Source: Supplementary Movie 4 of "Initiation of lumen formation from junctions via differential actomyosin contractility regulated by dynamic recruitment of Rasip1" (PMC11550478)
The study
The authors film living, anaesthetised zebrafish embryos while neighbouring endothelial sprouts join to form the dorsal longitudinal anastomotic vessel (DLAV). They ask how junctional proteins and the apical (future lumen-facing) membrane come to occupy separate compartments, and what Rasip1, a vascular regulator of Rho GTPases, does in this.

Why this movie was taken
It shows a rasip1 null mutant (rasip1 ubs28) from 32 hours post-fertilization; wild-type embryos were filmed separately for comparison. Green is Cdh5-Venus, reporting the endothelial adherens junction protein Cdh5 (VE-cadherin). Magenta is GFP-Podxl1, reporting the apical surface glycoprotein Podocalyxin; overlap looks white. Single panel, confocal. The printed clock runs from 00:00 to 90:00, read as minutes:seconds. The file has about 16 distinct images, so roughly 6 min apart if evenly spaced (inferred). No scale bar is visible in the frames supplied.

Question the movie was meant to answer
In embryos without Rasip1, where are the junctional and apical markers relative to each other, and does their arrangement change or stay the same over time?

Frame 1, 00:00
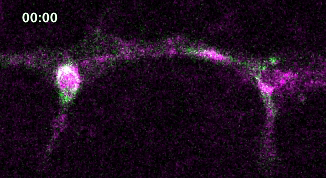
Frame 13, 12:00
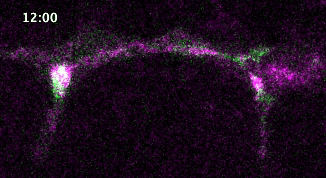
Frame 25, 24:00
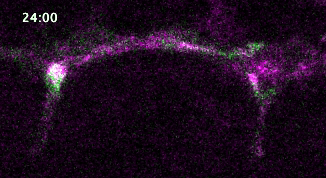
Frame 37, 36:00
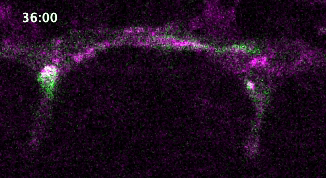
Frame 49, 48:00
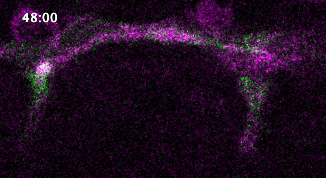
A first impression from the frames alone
Mixed patches repeatedly lose Podxl1 before Cdh5. Frames: the same order appears at three sites. The left-hand contact becomes mostly Cdh5 over about 90 min. The right-hand stalk dot loses Podxl1 by 42:00 while Cdh5 lingers. The branch spot is strongly mixed at 66:00, richer in Cdh5 at 72:00 and a diffuse Cdh5 patch by 84:00. Inference: mixing may be unstable in one direction, with apical protein leaving a junctional patch faster than Cdh5 does. That would be a slow sorting activity that remains without Rasip1, but ends with junction instead of a cleared pocket.

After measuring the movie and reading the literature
Collapsing vessel pockets lose surface marker first
In one zebrafish embryo lacking Rasip1, two of three bright vessel contacts lost more lumen-surface marker than junction protein; the paper already shows the main one, and the third claimed example does not hold up.

When two sprouts meet, junction protein normally clears to a ring around a pocket of apical membrane. The first reader saw three mixed patches in a rasip1 mutant that each lost the apical marker Podxl1 before the junction protein Cdh5, and suggested a leftover sorting activity. The decisive tests, more mutant embryos with both markers and photoconversion of Podxl1, cannot be run here. The order holds at 2 of 3 sites in one embryo.

The left contact is the strong case. Podxl1 falls about 80% and Cdh5 about 59%, and the ratio halves. A fixed disc gives the same direction, with a rebound at 48 min. Bleaching does not explain it: total magenta is steady and ratios elsewhere rise. But the site begins as a Cdh5 ring filled with Podxl1, not a mixed patch; the filling shrinks while the ring condenses. The two markers separate until 72 min, then overlap again.

The right dot is weaker. It starts rich in Podxl1, is balanced at 36 min and Cdh5-rich at 42 min (ratio 0.79), a lead of one interval. That value lies within the scatter of ordinary arch maxima, and the dot is lost afterwards.

The branch spot fails. Its ratio goes 1.22, 1.04, 1.19, and the later value depends on which marker is used to place the measurement.

In the one wild-type movie with both markers, I followed three contacts with moving boxes. Two dip and recover, one rises, none ends lower. The clearest dip is mostly Cdh5 gain, so it does not show that wild-type patches lose Podxl1. The contrast is lack of net loss in wild type, one embryo per genotype.

The main event is already published. The text says Podxl1 progressively disperses in mutants and cites this movie; Fig. 2I shows this left contact with channels split. The caption calls it degeneration of rings and lumens, and Fig. S2 shows transient mutant rings collapsing. An earlier rasip1 paper counted about 34% collapsed rings, and lumen collapse before contact loss is known from vessel pruning.

Seen: faster Podxl1 loss at two sites, and a shrinking filled ring at one. Inferred: pocket collapse, about 80% likely on the left and 55% for the right dot. Untested: cause, and whether Podxl1 is internalised or spreads. One-way sorting is not supported. What remains outside the paper is a one-interval lag at one small dot, of little weight.

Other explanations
1. Residual one-way sorting of mixed patches (first reader). For: left centroids separate until 72 min. Against: neither confirmed site is shown to begin as a mixed patch (left is a filled ring, right is Podxl1-rich at 6 min), overlap returns, the third site fails. Untested mechanism; about 8%.
2. GFP bleaching. Against: total magenta steady, ratios elsewhere rise. Under 3%.
3. Rotation or depth change. For: the vessel drifts, the left site narrows, the ratio is uneven. Against: Podxl1 falls 80% while Cdh5 falls 59% in the same mask. About 7% for the left site; higher for the right dot, seen for one interval.
4. GFP/Venus crosstalk. Fig. S11 shows none visible for Myl9a-GFP and Cdh5-Venus; Podxl1-GFP was not tested. About 2%.

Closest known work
Nearest: PMC11550478 (source; opened by passages and figures): same movie, same left contact, same outcome. Left as new: only a possible one-interval lag at one right-hand dot and the plotted ratio.
PMC8380458 (passages opened): rasip1 ubs28; about 34% collapsed anastomotic rings, frequent apical collapse, isolated luminal pockets. It also reports broadly normal EGFP-Podxl in mutants at 48 hpf. No two-marker loss order in passages read.
PMC11564304 (passages opened): heg1 and krit1 mutants, junctions collapse to patches or lines together with apical fragments; wild-type immature rings also collapse transiently. Different genes.
PMC4401649 (passages opened): type I pruning, lumen collapses before cell contacts resolve. Different vessel; no Podxl1 in passages read.

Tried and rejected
Bleaching: rejected. Branch spot: rejected, the 84 min value depends on the marker used to place it. First wild-type run: fixed boxes let neighbouring vessel and printed labels into the masks; replaced by moving boxes. It led me to write that 1 of 3 contacts dips and two show no lasting fall; the corrected count is 2 of 3 dip, 0 of 3 end lower. The wild-type ring's early drop is mostly Cdh5 gain (525 to 642 by 25 min) with Podxl1 nearly flat (410 to 369), so it is not a clean case of Podxl1 loss and I no longer use it as proof that wild type does the same. Its ratio above about 0.8 after 105 min follows contact with the neighbouring vessel. Boxes were hand-placed. Searches returned no paper I recognised as plotting this order.

